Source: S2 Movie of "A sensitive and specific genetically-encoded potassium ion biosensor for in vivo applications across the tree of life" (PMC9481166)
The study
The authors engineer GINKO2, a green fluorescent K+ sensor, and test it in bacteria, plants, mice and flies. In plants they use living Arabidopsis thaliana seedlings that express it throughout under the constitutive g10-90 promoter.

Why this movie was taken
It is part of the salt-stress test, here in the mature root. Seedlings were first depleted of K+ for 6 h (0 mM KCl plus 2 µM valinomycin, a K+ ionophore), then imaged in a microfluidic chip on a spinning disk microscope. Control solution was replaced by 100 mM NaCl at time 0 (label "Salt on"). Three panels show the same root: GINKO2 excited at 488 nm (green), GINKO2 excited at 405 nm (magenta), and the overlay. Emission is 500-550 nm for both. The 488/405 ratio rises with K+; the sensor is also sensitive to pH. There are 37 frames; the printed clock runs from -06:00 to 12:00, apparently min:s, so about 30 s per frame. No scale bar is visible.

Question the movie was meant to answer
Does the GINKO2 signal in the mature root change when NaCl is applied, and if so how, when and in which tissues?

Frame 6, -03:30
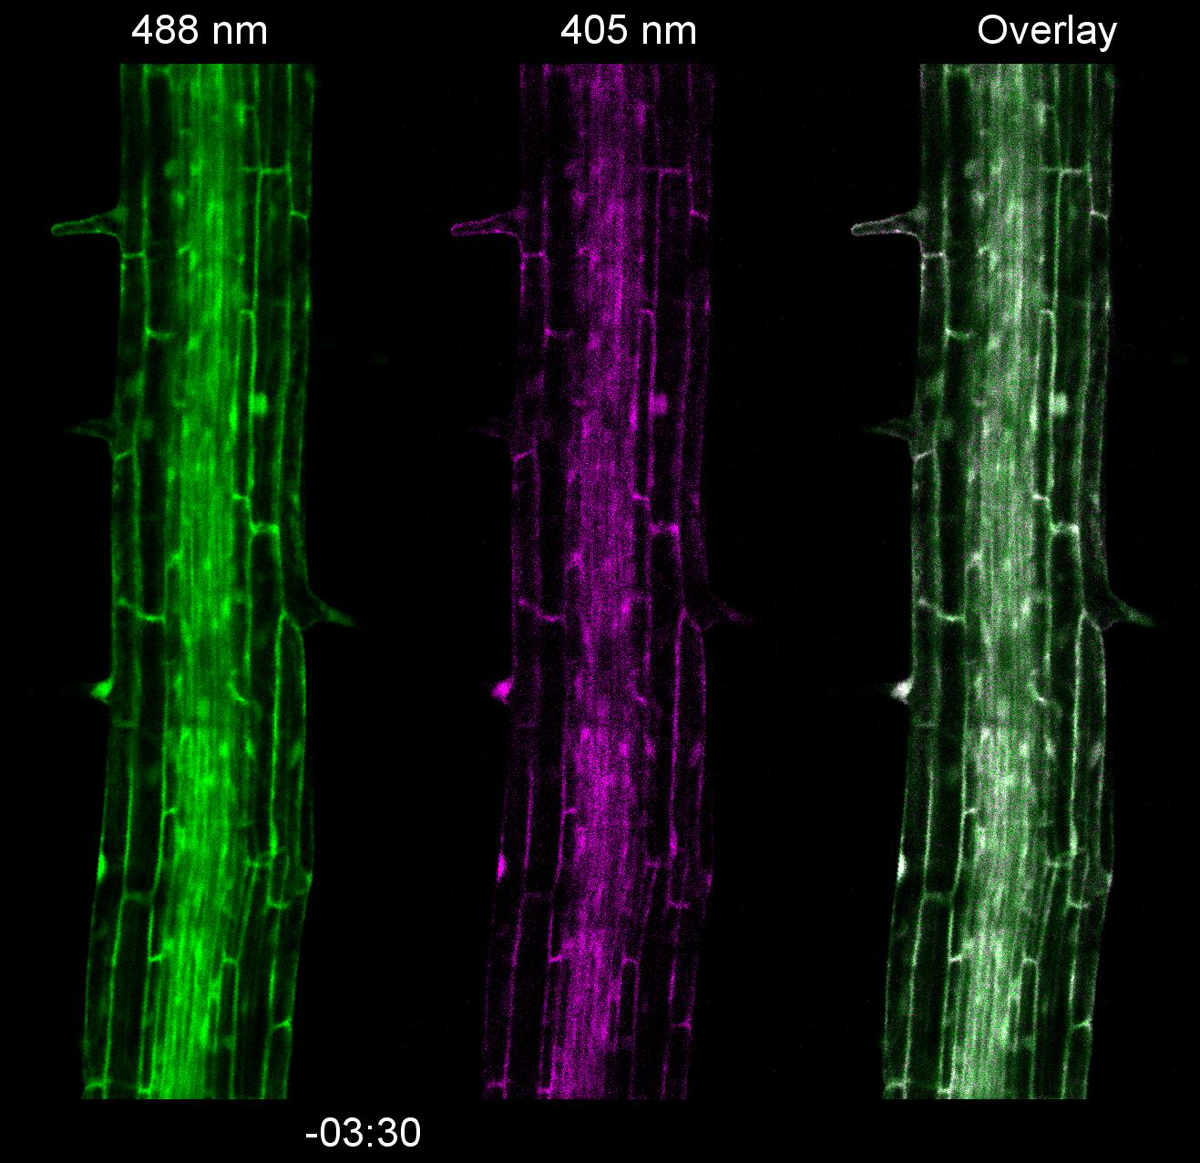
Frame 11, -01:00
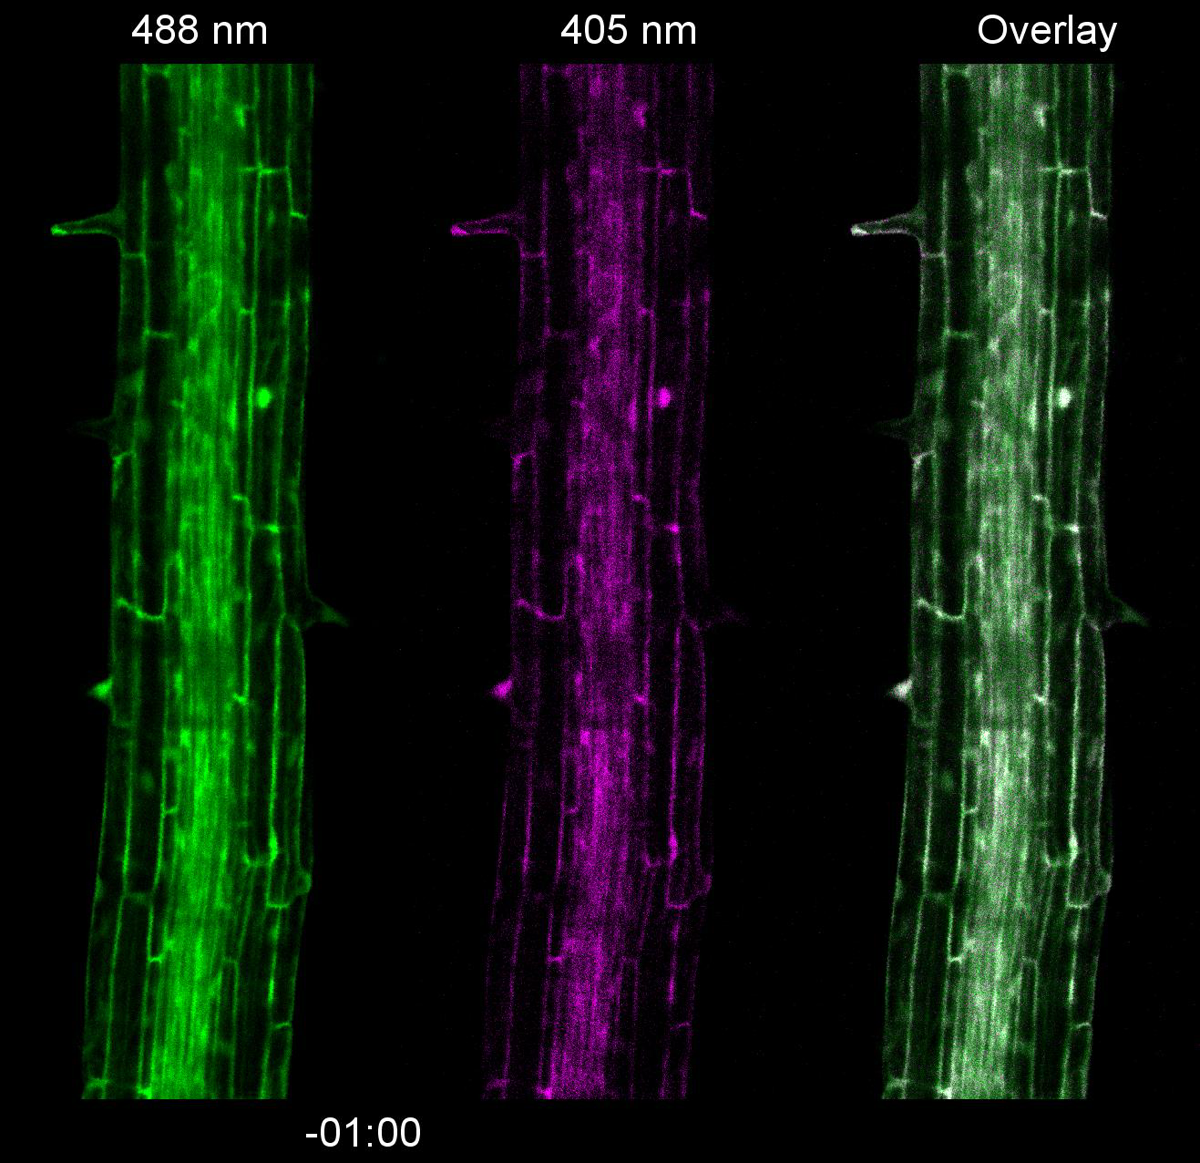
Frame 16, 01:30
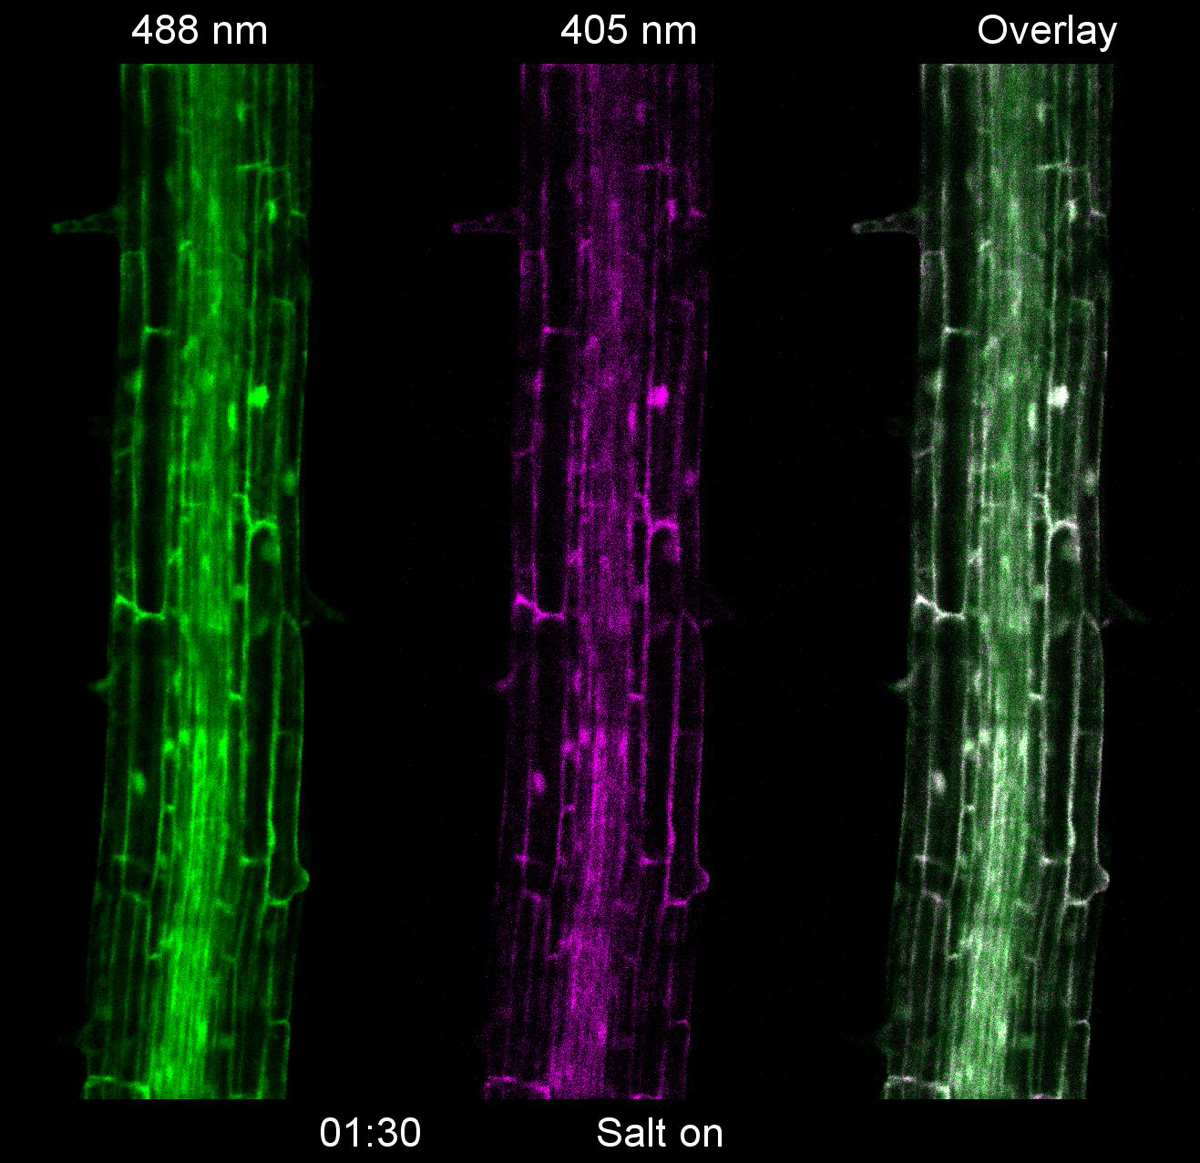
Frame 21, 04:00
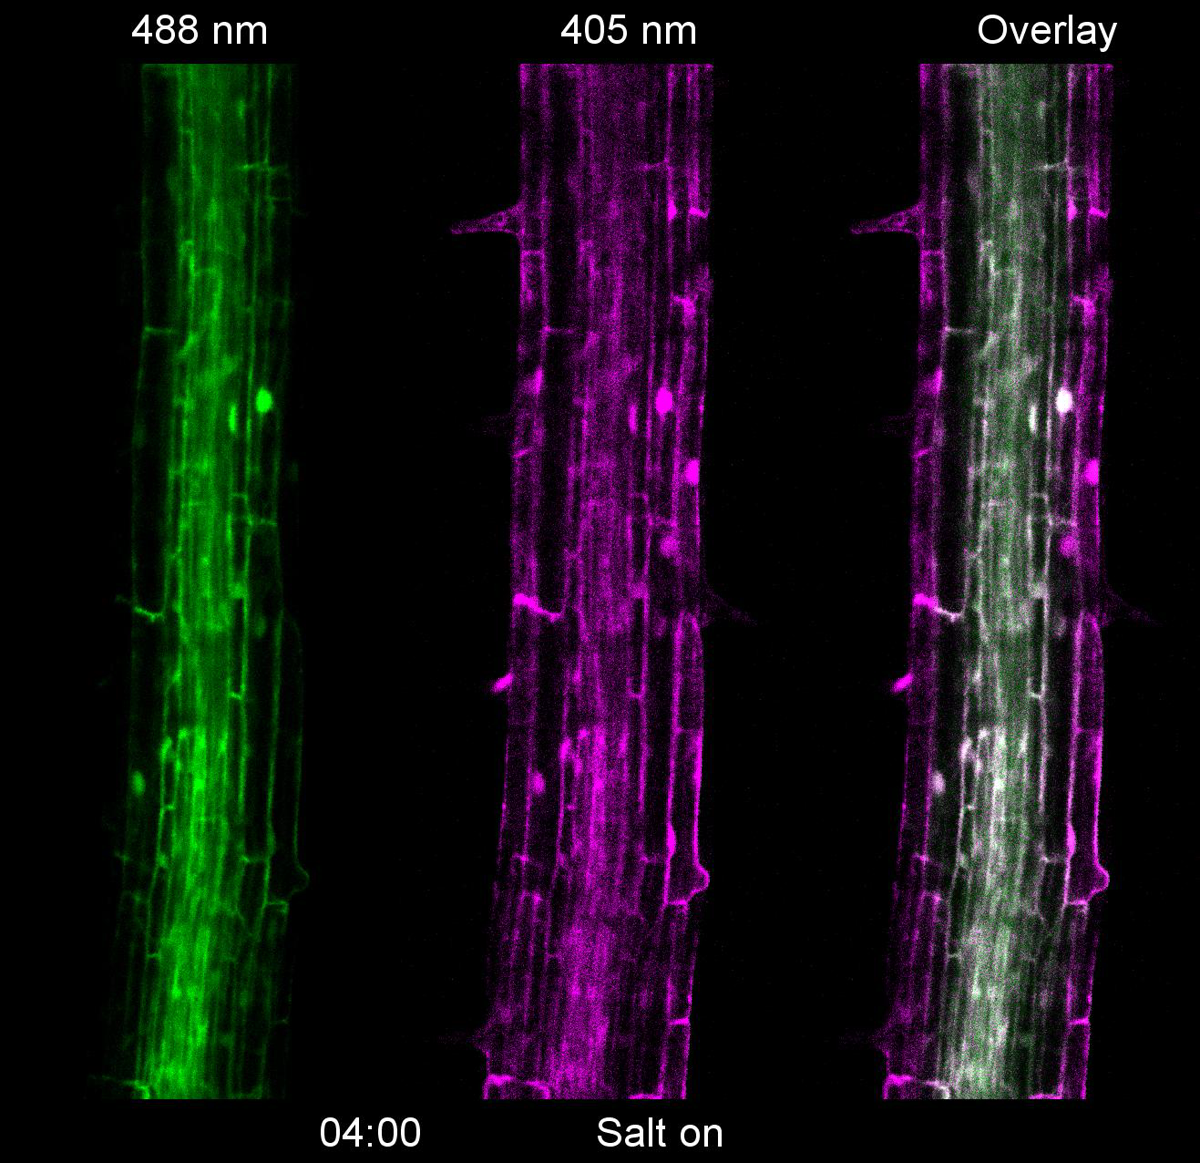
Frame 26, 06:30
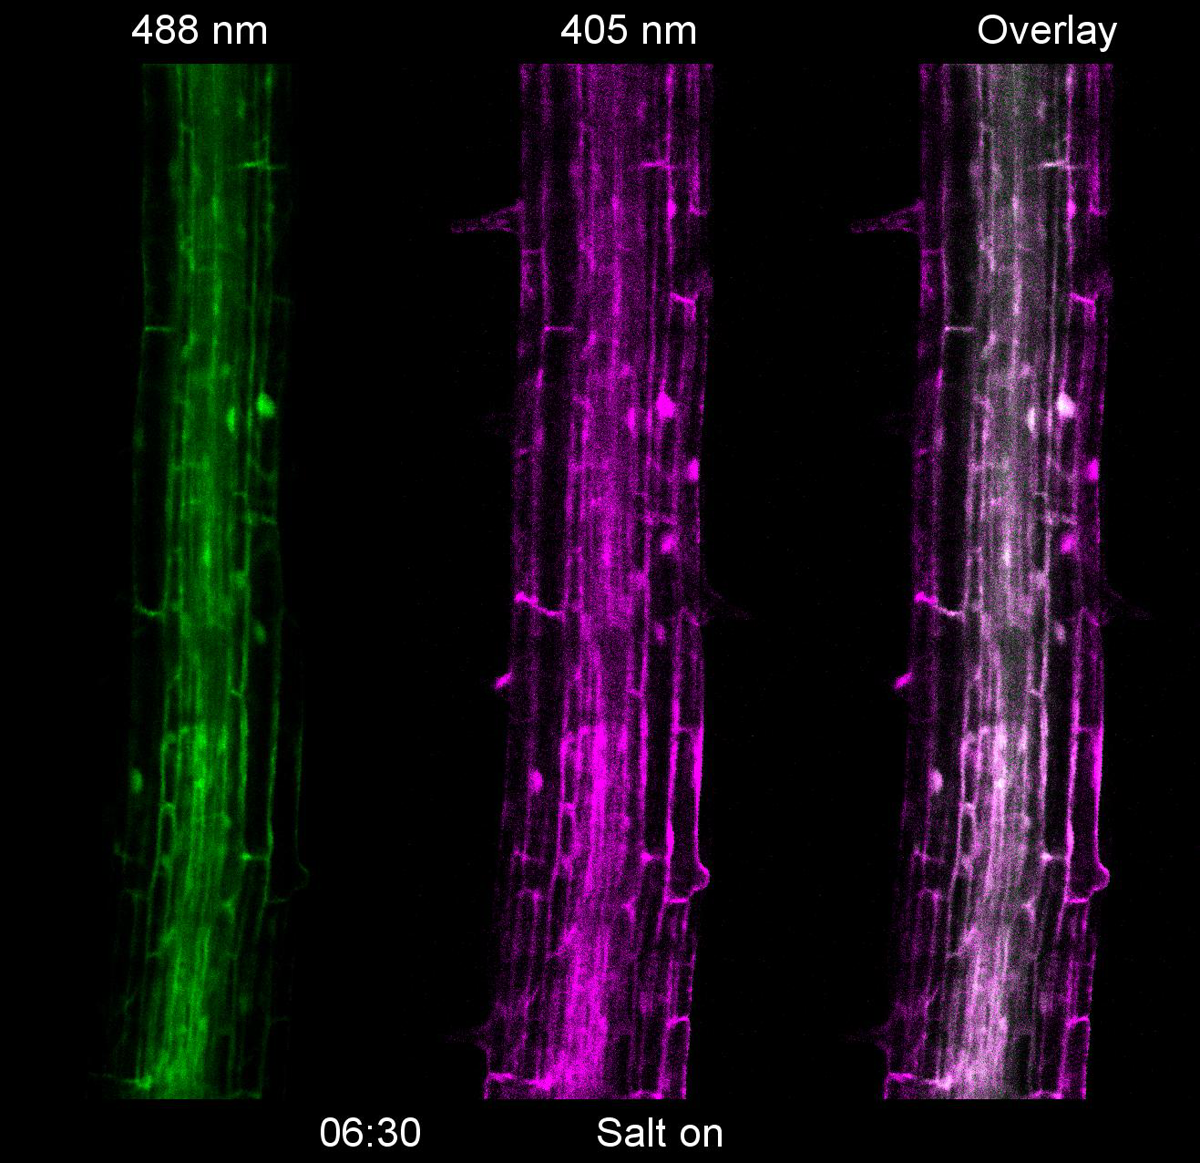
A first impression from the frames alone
One epidermal flank switches GINKO2 state almost together along its whole visible length while the next file inward holds on. Seen: between 02:00 and 02:30 one epidermal flank loses most of its 488 nm signal as its 405 nm signal rises, across several cells within one frame interval. The file just inside changes much less. Opposite changes in the two channels argue against simple defocus. Inference: an all-or-none event, such as a depolarisation threshold that opens outward K+ channels, would make neighbouring cells fall together and stop at a cell boundary. Simultaneous arrival of salt at that face of the root is the plainer alternative. A fast acid shift would look the same.

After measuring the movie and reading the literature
One side of a root switches abruptly in salt
In one root, about two and a quarter minutes after salty water was turned on, all six outer cells visible along one side changed potassium-sensor colour mostly within the same half minute, while the layer inside changed less and the other side changed later and more gradually; whether potassium loss or acid did it is untested.

What could not be tested comes first. This movie has no tracer dye, voltage, Ca2+ or pH sensor and no mutant, and its frames are 30 s apart, so the proposed depolarisation threshold is untested. The one boundary test available did not support it clearly: jumps in timing at cell ends are not significantly larger than elsewhere (right p = 0.08, left p = 0.36), and the largest jump lies inside a cell.

The event itself is real. The epidermis meets salt first, and on the left flank 6 of 6 visible cells (9 of 9 regions) make their largest change between 02:00 and 02:30: 488 falls to 0.33-0.59 of its value while 405 rises 1.5-2.3-fold. Half-times vary by 0.10 min SD along the flank, and a median 78 % of the 405 rise falls in one interval, though 8 of 47 bins make less than half. Motion and clipping do not explain it. The display black level inflates its depth.

The first description needs narrowing. The file inside also takes a smaller drop, in the same interval in 3 of 5 regions. Of four hairs, three lag their flank and one leads; two are faint. The right flank is slower and staggered, and two of three nuclei just inside it change before it does.

Salt arriving along one face in a slow flow therefore remains a sufficient account of the shared timing (about 0.5). Lagging hairs and non-monotonic right-flank timing suggest some cell-level steepness as well (0.4). Channels opened by depolarisation are a known route for K+ loss; membrane damage is the published alternative, and these cells were K+-starved and valinomycin-treated. Lumen signal rose in two of four cells measured. Acid is equally open: the authors' pH sensor rose 5 % in this tissue and they do not assign the epidermal change to K+ alone; chronic salt acidifies mature epidermis. Undepleted root tips do not show the fall at all (S9C), so pretreatment may matter.

The nearest known result is the paper itself. Its S10 kymograph shows a sharp one-flank change at one position, undescribed, whereas Fig 5C averages it to a gentle slope. What is left as new is the extent along six cells, the staggered opposite side and the hair timing, all from one root. The root-tip movie has two of seven sampled regions with similar steps, chosen from the map. This is a modest lead: dye, faster frames and a pH sensor in the same cells would decide it.

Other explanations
1. Salt arrival alone, cells responding smoothly. For: slow flow (3 uL/min), side-to-side difference, 0.2 min left trend, timing jumps not tied to cell ends. Against: 3 of 4 hairs lag; non-monotonic right flank. About 0.5.
2. Acidification as main ion. For: pHGFP in mature epidermis rises 5 % and the authors cannot assign the change to K+ alone. Against: that mean drifts gradually, though averaging would hide steps. About 0.35; compatible with 1.
3. Membrane or tonoplast failure in K+-starved, valinomycin-treated cells. For: lumen/wall 405 ratio rises in one left cell (0.27->0.41, frames 17->21) and one right cell (0.13->0.26, frames 18->21); 405 then fades. Against: the other two of 4 cells measured show little (0.17->0.19; 0.07->0.09); nuclei stay distinct. About 0.2.
4. Display, focus, drift or splice artefact. Against: opposite channel changes, unclipped 405 step, little motion. <0.05 for the event; display scaling does inflate its depth.

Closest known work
Nearest: PMC9481166, the source (opened): S10 already plots the sharp one-flank change at one position. Left as new: its extent along 6 cells, the staggered other flank and the hair timing, in one root.
PMC7848100 (opened, passages): NaCl depolarises root cells and can open outward K+ channels; sunflower protoplast patch clamp, no tissue timing.
PMC5853854 (opened, passages): GORK in epidermis, hairs, cortex and as salt-induced K+ leak; the study is of hypoxia.
PMC3583904 (opened, passages): argues NaCl-driven K+ efflux in rice is membrane damage, not channels; tracer fluxes, no cells resolved.
PMC9783886 (opened, passages): mature-zone epidermis 0.4-0.6 pH units more acidic under chronic salt; not minutes.
PMC9960406 (opened, passages): 100 mM NaCl makes vasculature relatively more alkaline than outer layers.
PMC7504304 (opened, passages): K+ dye in root hairs, dimmer after 12 h NaCl; no minute-scale switch in passages read.

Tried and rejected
Dropped from my first version: a cell-bounded switch, because timing jumps at cell ends are not significantly larger than elsewhere. Clipping: unclipped 405 has a median t50 of 2.25 min. Drift or defocus. Texture correlation as a test for loss of cytoplasmic motion: no clear difference. Lumen filling as a rupture test: 2 of 4 cells. Edge movement as an arrival clock: suggestive only.

